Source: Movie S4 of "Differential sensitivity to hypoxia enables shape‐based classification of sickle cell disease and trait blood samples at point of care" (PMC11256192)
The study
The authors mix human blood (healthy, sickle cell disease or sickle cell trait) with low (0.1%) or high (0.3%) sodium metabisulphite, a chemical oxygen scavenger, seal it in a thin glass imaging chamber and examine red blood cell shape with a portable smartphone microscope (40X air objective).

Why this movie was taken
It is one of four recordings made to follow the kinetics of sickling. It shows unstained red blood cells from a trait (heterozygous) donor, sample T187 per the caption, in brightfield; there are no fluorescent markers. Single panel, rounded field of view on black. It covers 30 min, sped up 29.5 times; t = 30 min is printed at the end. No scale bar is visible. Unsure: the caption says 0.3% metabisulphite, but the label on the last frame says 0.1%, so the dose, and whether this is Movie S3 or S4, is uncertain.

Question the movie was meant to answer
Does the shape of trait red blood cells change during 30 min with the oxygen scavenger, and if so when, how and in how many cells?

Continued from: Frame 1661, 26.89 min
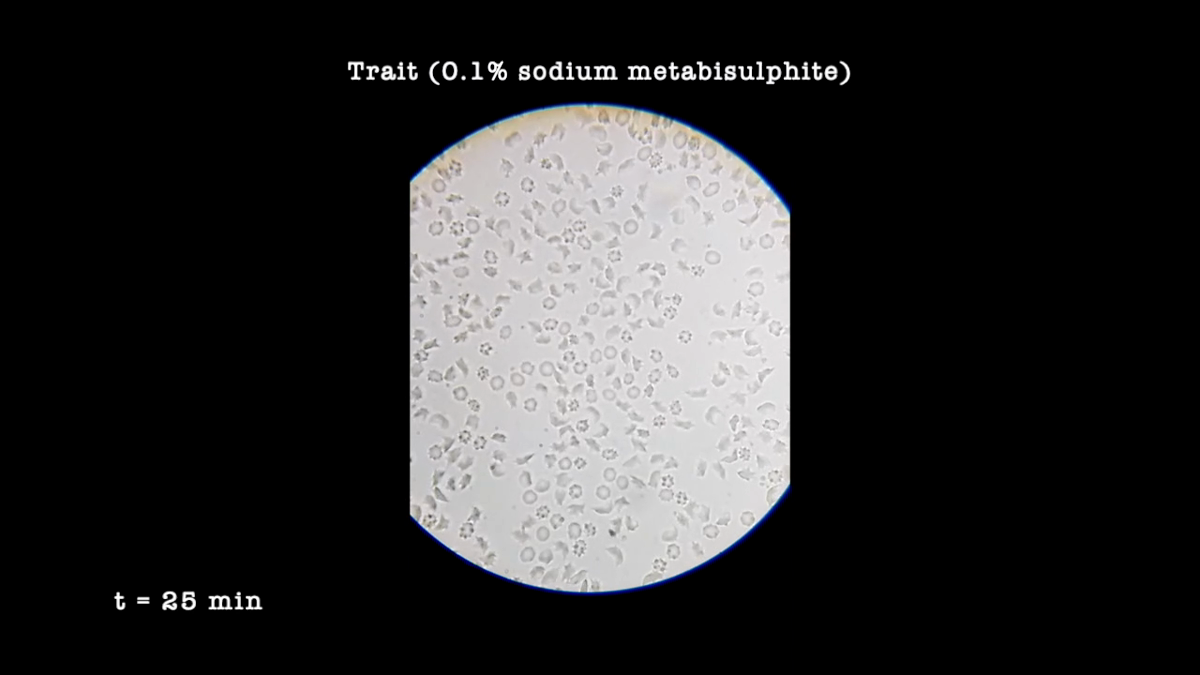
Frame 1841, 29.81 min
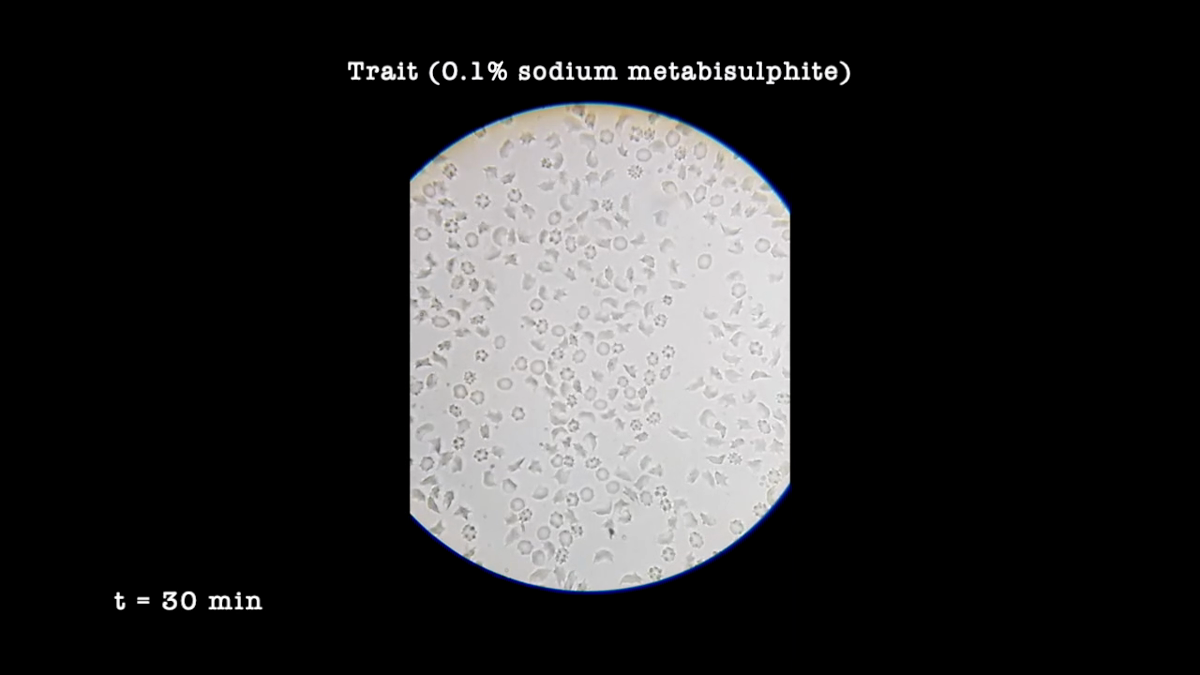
Haemoglobin S still sickles an occasional red cell: two evenly studded echinocytes in the upper half lose their spicules in these last three minutes. One becomes a flat, pale, elongated cell at about 27.7 min, and a more isolated one to the right becomes a pointed sliver at about 28.2 min, each within seconds. After four quiet minutes this shows a very slow tail rather than a true stop, and that some late echinocytes were in a delay of nearly half an hour. No followed crescent rounds up. The large notched crescent in the upper left keeps its cut-away side, as expected if fibres persist while oxygen stays low.

Nearby, two studded echinocytes drift together with their spicules intact, and isolated smooth discs in the upper half stay round. These survivors probably contain too little or too dilute haemoglobin S to deform at this oxygen level; undetected polymer or an even longer delay remains possible.

Overall, sickling was abrupt in individual cells but staggered across the population: first at about 6 min, fastest at about 8–10 min, about half the cells by 11–12 min, then a slow tail to about 60%. The movie does not test reoxygenation, so it cannot show whether this is reversible.

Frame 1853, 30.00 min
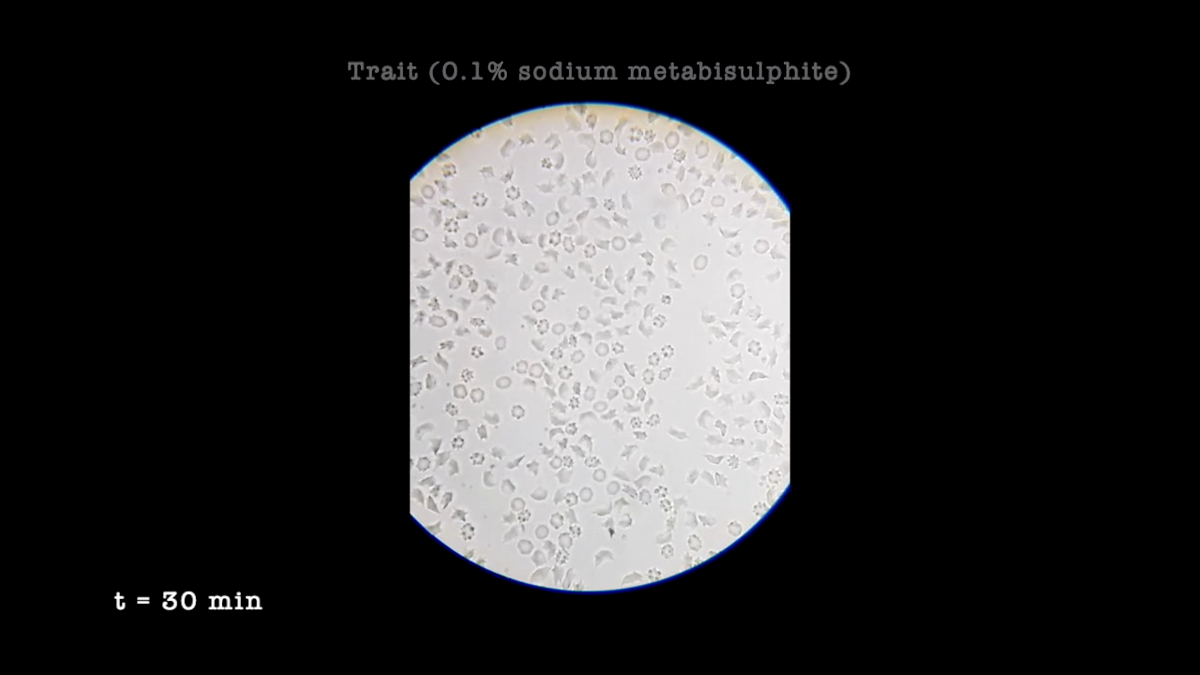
The red cells do not visibly change over these last eleven seconds. That is longer than several of the earlier conversions took, yet cells matched one to one through a slight shared drift show no new sickling and no recovery. Two neighbouring discs left of centre keep their faintly polygonal rims, the studded echinocytes around them keep their spicules, and the crescents and many-pointed cells near the lower left margin stay sharp. Haemoglobin S fibres therefore probably still hold the sickled cells in shape, while membrane and skeleton set the shape of the others.

So short a gap adds little to the near-plateau, which rests on the preceding minutes. Sickled cells make up about 60–65%. What spares the rest is unresolved: low haemoglobin S content, dilute haemoglobin or a very long delay would look alike here. The dose is uncertain too. A companion 30 min recording of the same donor, labelled 0.1%, ends with almost no sickled cells, only more crenated ones, so these cells probably received the higher 0.3% dose.

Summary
Trait red cells carry haemoglobin S diluted by haemoglobin A. As metabisulphite removes oxygen in the sealed chamber, haemoglobin S can polymerise after a delay, and its fibres probably overpower the membrane skeleton. At the start, the cells were discs and echinocytes, with no convincing crescents, and crenation crept up over the first 5 min. The first cell sickled at about 6.0 min and others from 6.3 min, reaching about a tenth by 7.7 min. Conversion was fastest at about 8–10 min, and about half the cells were crescents or many-pointed cells by 11–12 min. Individual switches often took only seconds, in discs and echinocytes alike, while neighbours stayed unchanged, which fits separate nucleation in each cell. A slow tail followed: at least a dozen followed cells converted between 15 and 22.5 min, none was found from about 22.5 to 27 min, and two more converted at about 27.7 and 28.2 min. About 60–65% ended sickled, and no followed cell reverted. A probable leukocyte crawled out of view by about 8–9 min.

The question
Yes, the trait cells change shape. Discs and echinocytes dominate at 0.00 and 6.16 min, when only one angular cell is clear; crescents and many-pointed cells are about half the cells at 12.89 min and about 60% at 22.35 and 30.00 min. Visible onset is about 6 min, half the final level is passed at about 9 min, and most conversion is done by 12 min. The printed labels agree with the frame-derived times to within about 0.3 min up to 25 min. The shares come from hand counts in two regions and an automated classification of over 200 cells per frame; drift, overlap and crenation leave an error of perhaps five to ten percentage points. The label reads 0.1% against the caption's 0.3%. The other recording of donor T187, also labelled 0.1%, shows at most one or two crescent-like cells after 30 min, so this movie is probably the 0.3% one and the contrast probably reflects dose. That is inference from two recordings with no oxygen reading. Polymer itself is inferred from shape.

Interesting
1. Cells switch within seconds, but onsets range from 6 to 28 min, even between touching cells. Delay can scale with up to the 40th power of haemoglobin S concentration (PMC7334536), so modest differences in content or concentration could set it. I am confident of the staggering, less of the cause. Density-fractionated cells or single-cell haemoglobin measurements, with oxygen monitored, would test it.

2. Crenation and sickling look like separate processes. In the non-sickling recording, cells with clearly irregular outlines rise from about a quarter to over half in 30 min; here crenation also rises before the first cell sickles, and studded cells can then sickle or persist to the end. The mildly scalloped cells common at 6.16 min could therefore be lost both to sickling and to deeper crenation. I am fairly confident that crenation progresses without sickling, but not of its cause. Comparison with scavenger-free blood at controlled pH and osmolality would help.

3. The probable leukocyte stretches, rounds up and travels about twice as far as neighbouring red cells at about 3–5 min and again at 6–8 min, with a trailing fringe, suggesting that motility survives early scavenging. I am fairly sure of the movement, less of identity. A nuclear dye, a leukocyte marker and an actin inhibitor would test this.

